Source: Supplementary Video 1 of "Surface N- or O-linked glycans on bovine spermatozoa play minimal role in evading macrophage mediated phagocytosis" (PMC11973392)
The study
The authors use enzymes to remove N-linked or O-linked sugar chains (glycans) from the surface of frozen-thawed Sahiwal bull (Bos indicus) spermatozoa, put the sperm together with macrophages grown in vitro from cow blood monocytes, and test by flow cytometry whether surface glycans affect uptake of sperm by macrophages.

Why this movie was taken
It is the live bright-field view of the control condition, macrophages with spermatozoa whose surface sugar coat (glycocalyx) is intact; two companion movies show sperm without N-glycans and without O-glycans. Single panel, greyscale transmitted light; no fluorescent marker is shown. In the assay, cells and sperm were mixed at about 1:2 and kept together for 1 h at 37°C; whether the filmed sample was prepared in exactly this way is not stated. No cell is labelled in the frames. Frame interval, total duration and time after mixing are not given. A scale bar is at bottom right, but its value is not legible.

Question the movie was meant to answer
How do macrophages and spermatozoa with an intact surface coat behave when they are together?

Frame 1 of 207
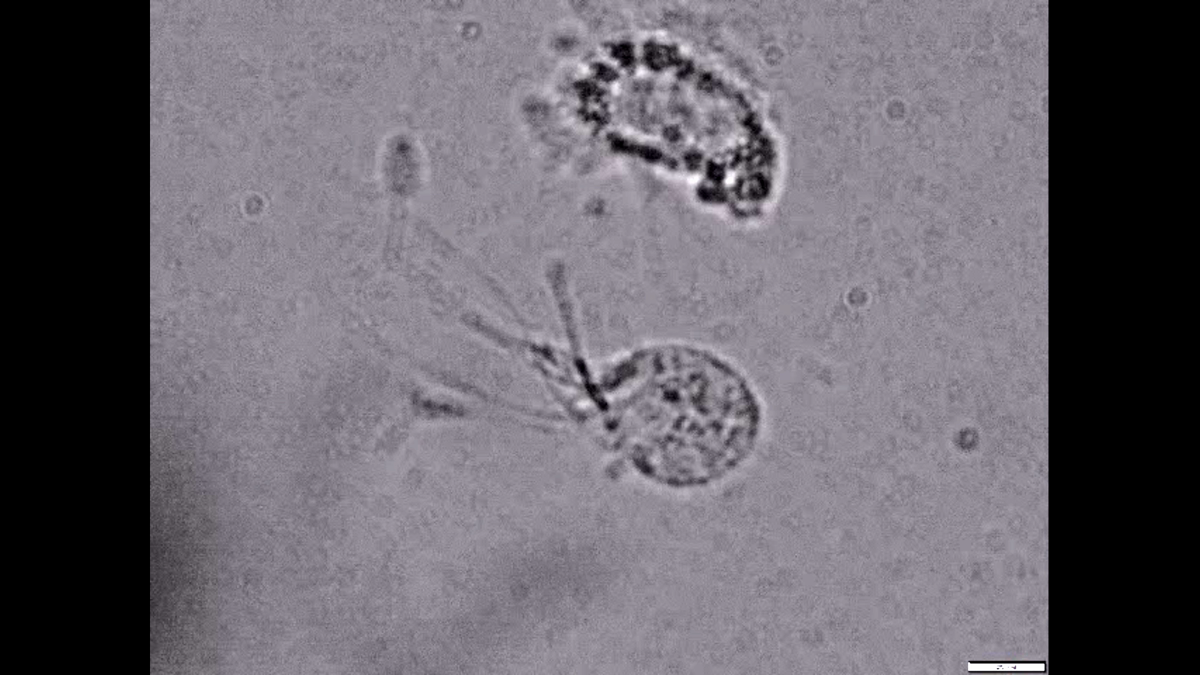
A macrophage is holding a cluster of spermatozoa at one side of its surface, so contact is already established when the film opens. The rounded, granular cell is most likely the macrophage, grown from blood monocytes. Several thin flagella and rod-like sperm parts, some probably heads seen edge-on, converge on one patch of its margin, while the rest of its outline is smooth and free. Some heads appear to lie away from the cell with their tails running toward it, which suggests tethering by the tail, although overlap at different focal depths could mimic this. The darker cell nearby, packed with coarse granules or vacuoles, may be a second macrophage, perhaps loaded or deteriorating; its contents cannot be identified.

Macrophages normally bind a target through surface receptors, then push actin-driven membrane around it and seal it into a phagosome. A sperm is an awkward target, with a compact head and a long, often beating tail. Its glycocalyx, rich in sialic acid in mammals, can mask recognition sites or engage inhibitory lectins. Here that coat is intact, giving the baseline for the enzyme-treated sperm. This frame shows close association, but no sperm can be called engulfed, and motility cannot be judged from one still.

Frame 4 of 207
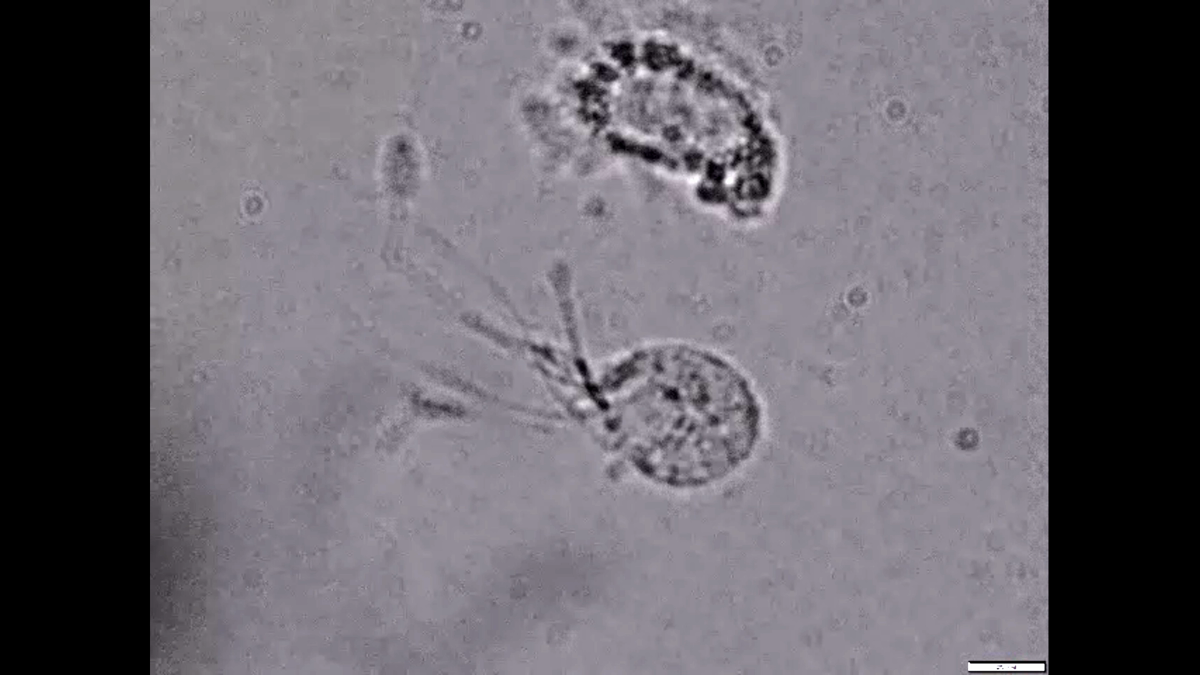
The macrophage keeps its hold on the sperm cluster and almost nothing changes: the flagella still converge on the same patch of its margin, and no membrane cup or extension advances along them. The coarsely granular neighbour is also unchanged.

The upright sperm's free end swings slightly toward the macrophage while its base stays put. The neighbour and the distant sperm head do not move with it, so this is probably a small pivot of the bound sperm rather than drift. The other tails keep nearly the same position and curvature. Active bull sperm typically beat their tails several to tens of times per second, so these sperm may be weakly motile or immotile, which is common after freeze-thawing, or held firmly by the contact. This stretch holds only two distinct images, too few to judge a beat. Phagocytic membrane usually takes minutes to surround a target, so the lack of progress here says nothing yet about whether the intact glycocalyx is blocking uptake.

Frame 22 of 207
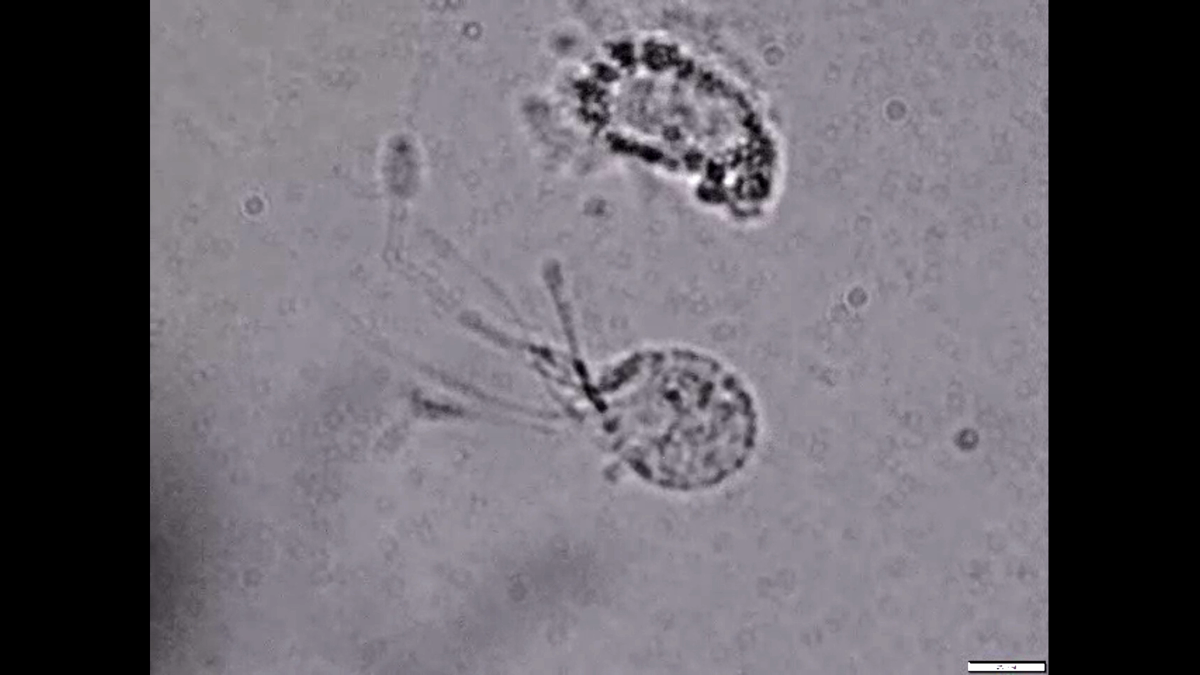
The macrophage's interior is mobile while its grip on the sperm holds. Its granules, probably lysosomes and other vesicles, change their arrangement, most clearly in the second half of this interval. Vesicle transport, cytoplasmic flow or Brownian jostling could produce this, as could a small rotation of the rounded cell carrying different granules into focus. The whole outline also shifts by about 3% of its diameter, partly toward the sperm-bearing side, as if the cell were settling or rolling slightly. The coarsely granular neighbour keeps almost exactly the same granule pattern and position, so whole-field drift is an unlikely cause; its stillness fits a deteriorating cell but does not prove one.

The upright sperm tilts a few degrees away from the macrophage, its free end moving more than its base. The contact patch shifts slightly in the same direction, so part of this tilt comes from the macrophage's own small movement and the rest may be passive swinging about the attachment; active pulling cannot be told from either. The other sperm hardly move and no membrane visibly advances along them: the sperm stay attached, with no visible step toward engulfment.

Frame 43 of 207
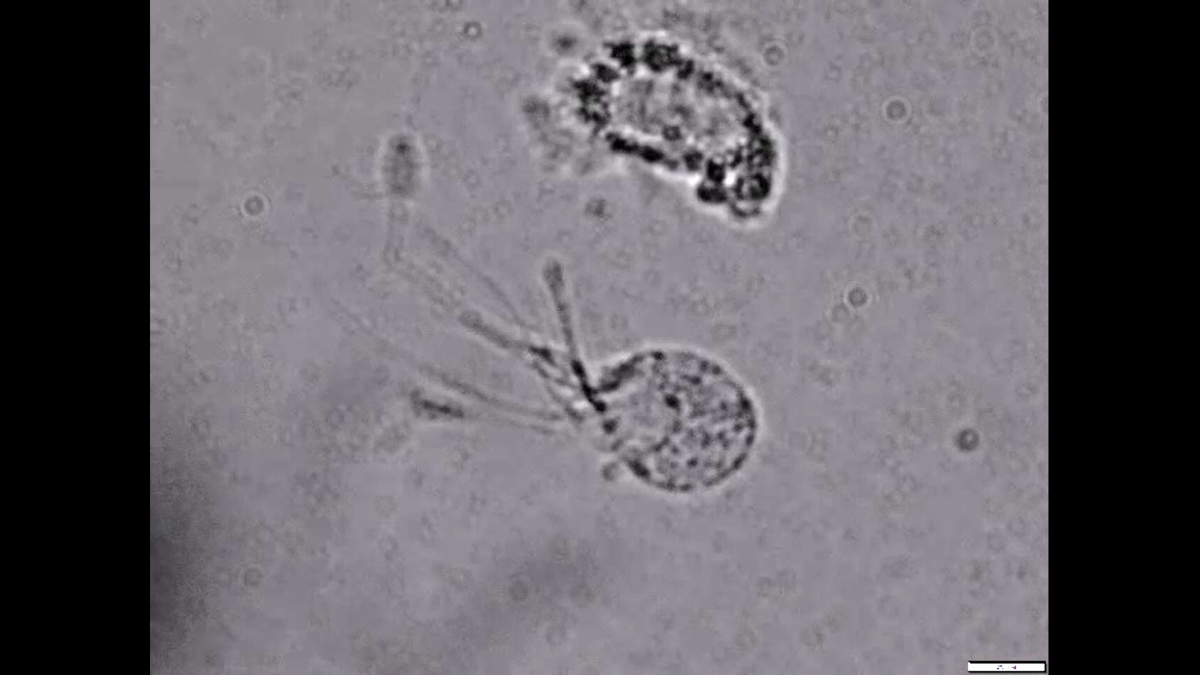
The macrophage's small granules keep jostling while its hold on the sperm stays fixed. The fine granules are rearranged at every moment sampled, with no net direction, which fits Brownian motion in a fluid cytoplasm, perhaps with some vesicle transport. One large dark granule and the thickened margins beside the contact patch nearly keep their places, so rotation of the whole cell, considered earlier, now looks unlikely. The pale zone behind the contact patch stands out more at the end, partly because the image is crisper. It could be the nucleus or cytoplasm that excludes granules, as actin-rich cortex does, but it cannot be identified here.

The upright sperm swings a few degrees back toward the macrophage, away again, and ends near its earlier angle, so its first tilt was not the start of steady pulling. Small reversals about a fixed base fit passive rocking better. None of the attached tails shows a clear beat, and no sperm moves deeper into the cell. Binding is stable, but uptake is not visibly progressing.

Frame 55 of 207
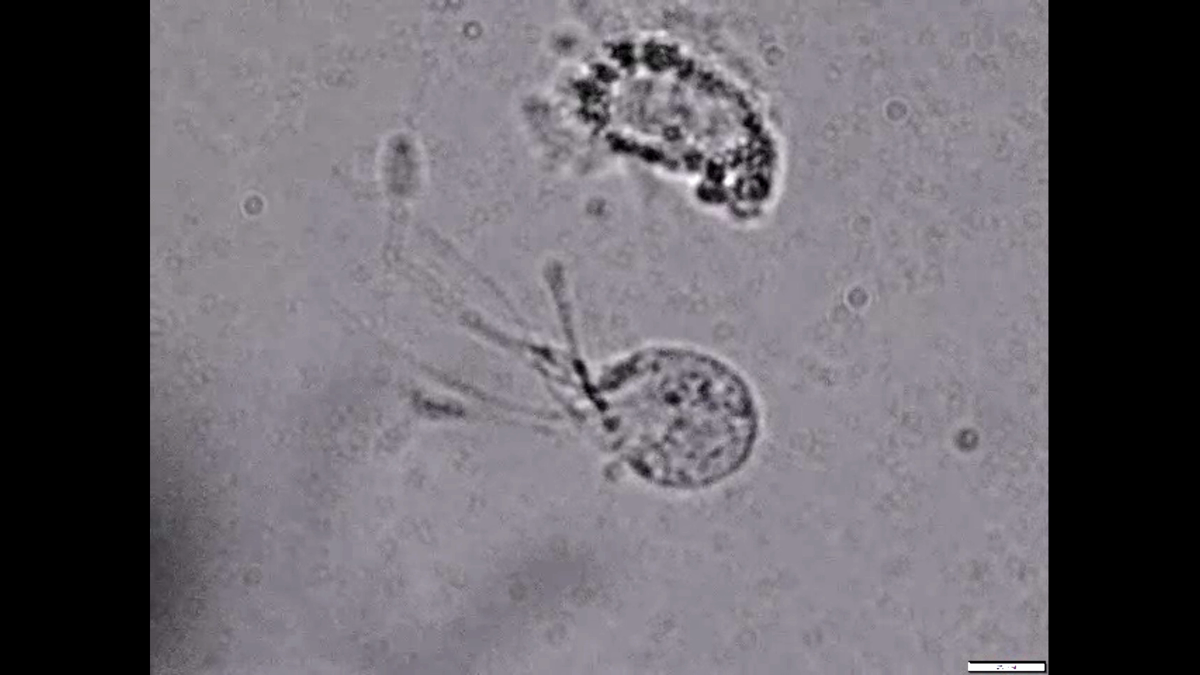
The macrophage stays internally fluid while its hold on the sperm does not advance. Its fine granules reshuffle again without net direction, and a second dark granule stands out beside the large one, which keeps its place. A dark body lay in about that spot near frame 22 and then faded, so this is more likely one vesicle moving in and out of focus than a new structure; nothing links it to ingested sperm. The pace cannot be judged, because only about one image in three is new and the rest are repeats.

The pale zone behind the contact patch stays largely free of granules while those around it move, although its border is softer at the end. This supports a real region that excludes vesicles, such as the nucleus or a dense actin meshwork, but no sperm outline appears in it.

The attached sperm keep their angles and exposed lengths, and the thickened margins beside the contact do not extend along them. The granule motion therefore shows a fluid interior, not active engulfment, and Brownian jostling alone would not prove that the macrophage is healthy.

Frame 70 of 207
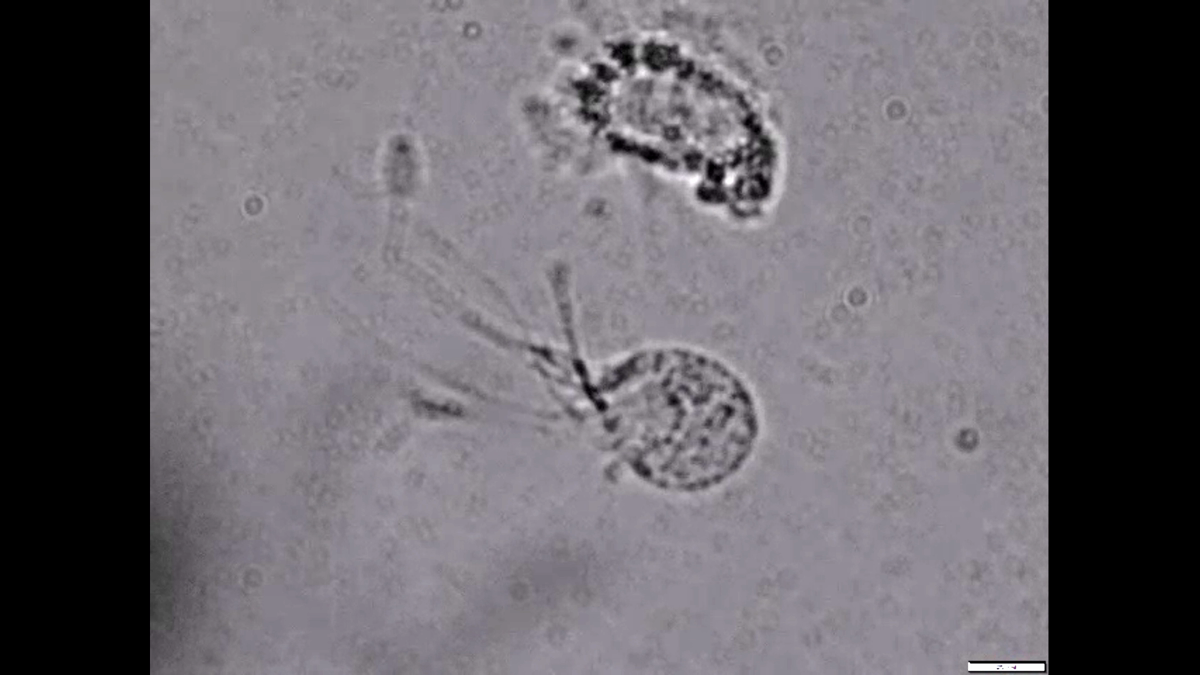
The macrophage still anchors the sperm cluster without drawing it in, and the upright sperm keeps rocking slightly on its hold. Its free end ends the interval a little closer to the macrophage, partly undoing the earlier tilt, while its base and exposed length stay the same. A small swing in both directions about a fixed point fits passive rocking from fluid movement, Brownian motion or shifts of the macrophage surface better than steady pulling, and no flagellar beat is visible. This sperm's brief fading midway, along with the macrophage's granules, is probably an encoding or smoothing effect on moving structures, not detachment or uptake, because the neighbouring cell stays sharp and the sperm reappears in place.

The macrophage's granules end in another arrangement, and the second dark granule is no longer distinct, so it probably moved out of focus or into a different grouping. The pale zone still excludes most granules, and the margins beside the contact have not advanced along the tails.

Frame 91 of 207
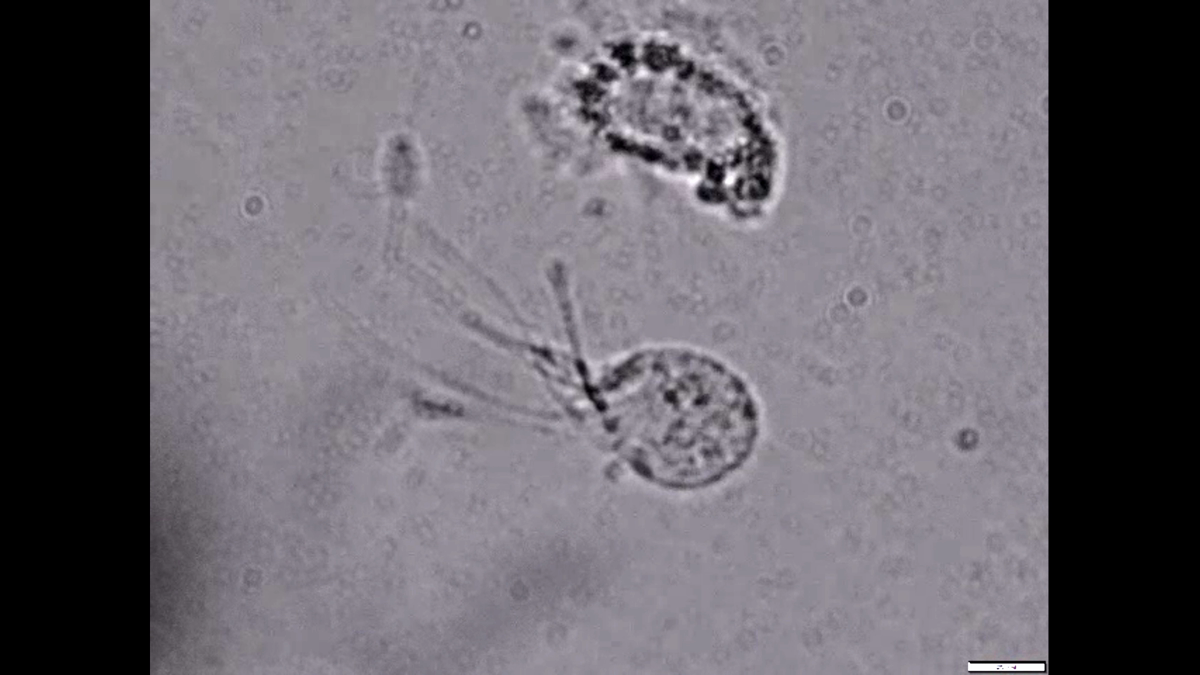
The macrophage keeps the sperm tethered without taking them in, while its granules go on jostling. The large dark granule holds its place through most of the reshuffling, and a second one stands out beside it again at the end. That return suggests a vesicle moving in and out of focus, or a repeated chance grouping, rather than newly ingested material. A granule that stays put while its neighbours move is probably larger, or held by the cytoskeleton or a denser region of cytoplasm.

The fine granules look sparser at the end, but this is probably smoothing of moving detail, since they were densely visible just before; it is not evidence that the macrophage has lost or released vesicles.

The upright sperm is almost still in this stretch: its free end finishes where it began, and its base and exposed length are unchanged. With no tail beat and no membrane advancing from the contact patch, this remains stable attachment, though the unknown elapsed time prevents calling it failed uptake.

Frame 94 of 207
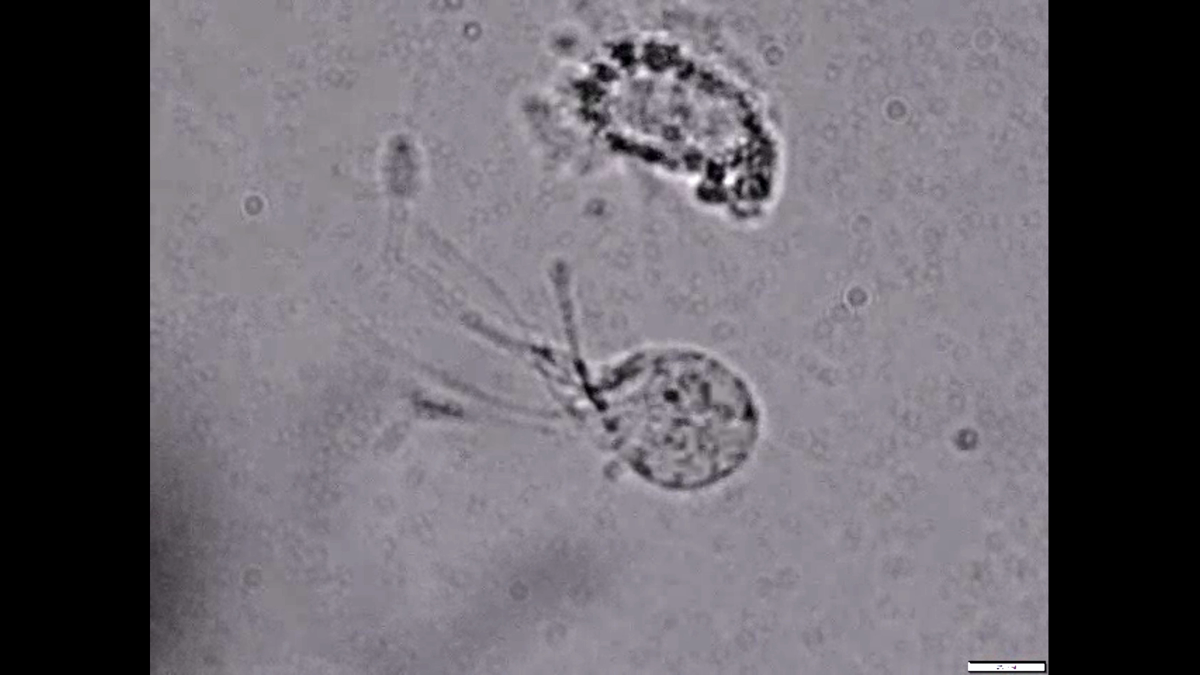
The macrophage keeps its sperm cluster tethered at the same patch, and only its granules change noticeably. They hold still for most of this interval and then appear rearranged in a single step. That probably reflects repeated images followed by an update rather than a burst of vesicle transport, especially as the interior turns blocky at the same moment. The large dark granule again keeps its place, while its partner changes from a compact spot to a paler, upright bar in about the same position. A vesicle shifting in focus, or overlapping with a neighbour, explains this better than a newly formed phagosome.

The upright sperm's free end ends very slightly closer to the macrophage, within its earlier rocking, and its base stays anchored. The thickened margin above the contact looks darker and closer to that base, but the difference is too small, in a single image, to count as membrane advancing. No tail beats, and no sperm loses exposed length, so attachment continues without visible uptake.

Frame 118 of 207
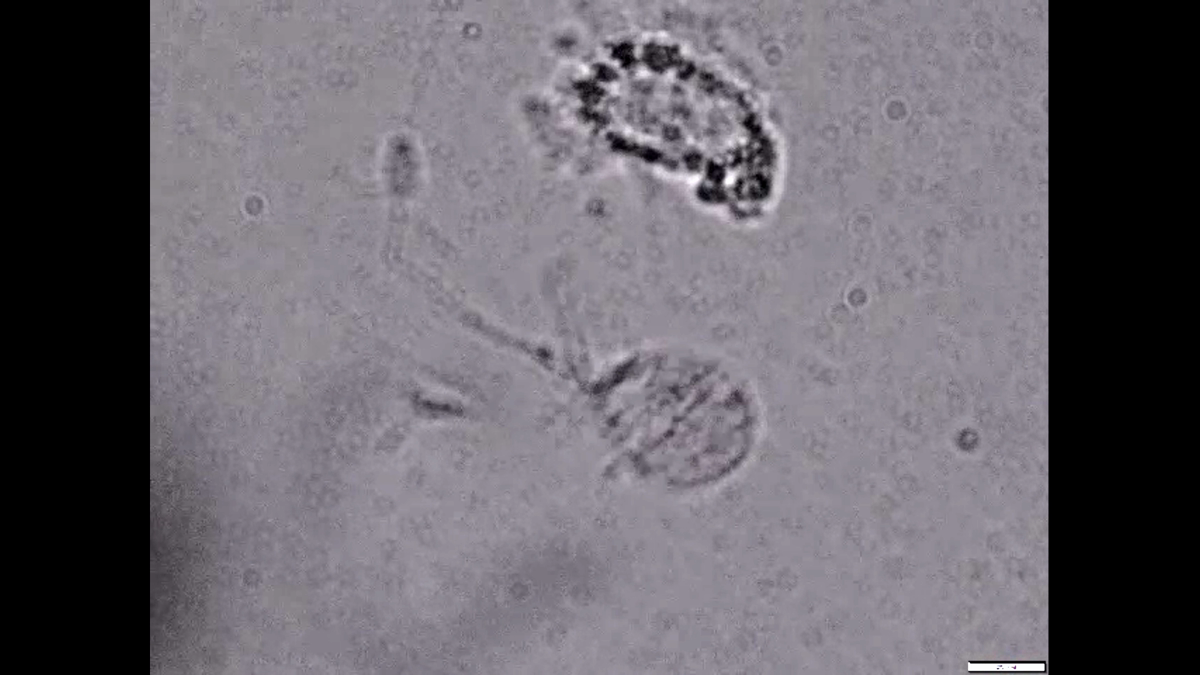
The macrophage holds the same sperm cluster through nearly all of this interval, with no step toward engulfment: the upright sperm leans away by about three degrees, within its earlier rocking, its base stays anchored and its exposed length is unchanged, and no tail beats. The fine granules reshuffle modestly while the large dark granule stays put, so the interior remains mobile around a fixed contact.

At the very end the macrophage loses its granular texture and sharp outline, the upright sperm fades to a ghost, and several tails disappear at once. This could suggest lysis, detachment or sudden uptake, but it is more likely an encoding loss like the earlier brief fading. The neighbouring cell stays sharp, which argues against a general focus change, and the sperm heads lying away from the macrophage have not moved, although one seems to have lost its tail. Released or ingested sperm should shift position. If the macrophage had really lysed, its texture should not return in later frames.

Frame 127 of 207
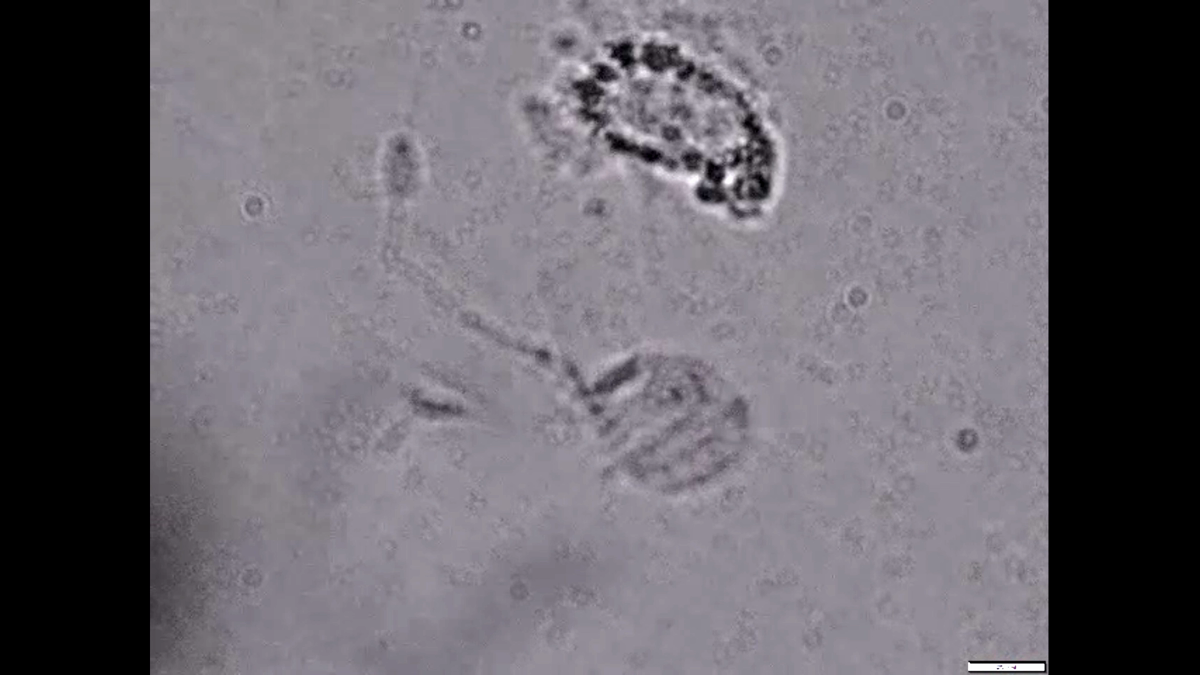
The macrophage has not lysed: its dark granules, crisp outline and convergent tails all return midway through this interval, which passes the test set in the last note. The upright sperm comes back too, anchored at the same base with nearly the same angle and exposed length, so it had been neither released nor taken in. A phagosome that had sealed around it could not hand it back this way.

The macrophage then loses its texture again in a single step, becoming pale and coarsely banded, and the upright sperm vanishes without visibly moving inward or drifting off. The neighbouring cell and the distant sperm heads stay unchanged, so this is probably another encoding loss, and the bands should not be read as ingested sperm. A brief tilt of the macrophage and its attached sperm out of focus remains possible. The short rod along the contact margin, perhaps a sperm head seen edge-on, looks darker but keeps its place. Tethering without visible uptake remains the best reading.

